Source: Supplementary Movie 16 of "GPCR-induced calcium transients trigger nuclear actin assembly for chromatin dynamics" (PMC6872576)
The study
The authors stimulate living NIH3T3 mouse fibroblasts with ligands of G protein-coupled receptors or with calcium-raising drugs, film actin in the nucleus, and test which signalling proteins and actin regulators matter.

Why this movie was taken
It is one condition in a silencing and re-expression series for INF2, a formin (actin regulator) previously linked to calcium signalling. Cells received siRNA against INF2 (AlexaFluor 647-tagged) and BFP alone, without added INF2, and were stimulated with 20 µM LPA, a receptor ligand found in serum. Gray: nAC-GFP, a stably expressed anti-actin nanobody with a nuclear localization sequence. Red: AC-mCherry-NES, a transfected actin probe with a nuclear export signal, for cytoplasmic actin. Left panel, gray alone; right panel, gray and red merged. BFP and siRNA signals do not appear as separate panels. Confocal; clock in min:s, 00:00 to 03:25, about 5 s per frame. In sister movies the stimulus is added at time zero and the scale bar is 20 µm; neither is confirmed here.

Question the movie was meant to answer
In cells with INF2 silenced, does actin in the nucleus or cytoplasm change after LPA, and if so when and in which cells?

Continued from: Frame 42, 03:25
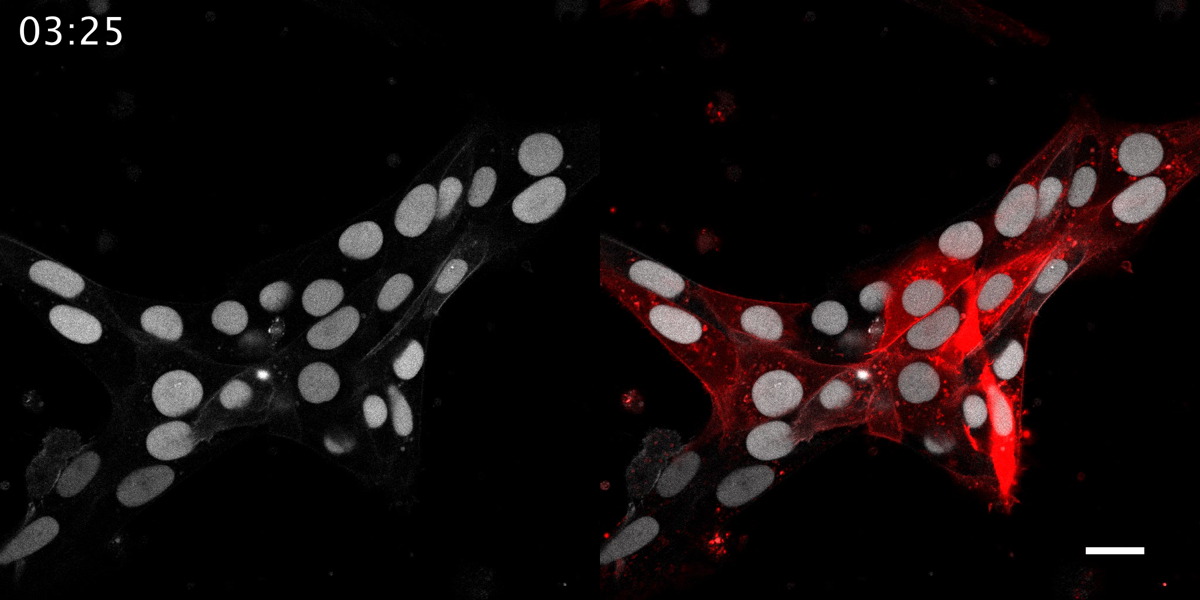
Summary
In NIH3T3 fibroblasts, LPA receptors can release ER calcium through Gq and phospholipase C, and other work links calcium/calmodulin to INF2, which assembles actin at the ER and around the nucleus. Here, cells treated with INF2 siRNA showed no coordinated actin response. From 00:00 to 03:25, nAC-GFP stayed diffuse in the nuclei, without new filaments or a transient rim, and AC-mCherry-NES kept its borders, fibres and puncta without building a perinuclear ring. The free edges kept their curvature, so no contraction was visible either. The resting cytoplasmic network therefore persisted under these conditions, presumably maintained by other actin assemblers.

The apparent changes come from focus. Nuclei and the compact spot in the small central cell dimmed slowly together until 01:05, then brightened in one step at 01:10. The spot was there from the first frame and the specks in two nuclei could be made out within the first seconds, so none of them is a late response. Only fine spikes at the brightest cell's tip moved on their own.

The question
Neither nuclear nor cytoplasmic actin visibly responds in any cell that can be judged. The 00:05, 00:35, 01:40 and 03:25 frames show this best. None of 21 measurable nuclei gained filament-like texture by 30%, whereas 16 of 36 did in the matched control-siRNA movie. There, filaments appear from about 00:10, cytoplasmic actin brightens around some nuclei by 00:30, and the nuclear filaments thin out after two minutes. Some cells with INF2 restored also respond, in a minority of nuclei. The brightest cell here could hide a weak cytoplasmic ring.

With those movies alongside, the silence is well explained by a requirement for INF2. Floating debris moved in the first ten seconds and then settled, which suggests that fluid was added at the start. Calcium release and knockdown are still not shown for these cells.

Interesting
First, discrete nAC-GFP specks sit in the narrow nucleus by the right free edge and, more faintly, in a large round nucleus. They could be stable nuclear actin clusters, probe aggregates or overlying folds. Confidence that they persist and precede any possible response is fairly high, but that they are actin is low. Z-stacks, phalloidin and a non-binding nanobody would test this.

Second, the small central cell carries nAC-GFP outside its nucleus, with an intense spot that lasts the whole movie. This could be an actin-rich fold or junction, a probe aggregate, or incomplete nuclear import, perhaps after a recent division. The location is clear; the cause is uncertain. Photobleaching recovery, membrane labelling and longer imaging would help.

Third, the sheet keeps its curved free edges throughout, although LPA commonly activates RhoA. Control-siRNA cells keep their outlines over the same time too, so this is probably not an effect of losing INF2; three minutes may be too short, since LPA-induced contraction of NIH3T3 cells was scored after 30 minutes in other work [PMC8191289]. Tension may also rise without deformation. Traction-force imaging with RhoA and calcium sensors over a longer time could separate these.

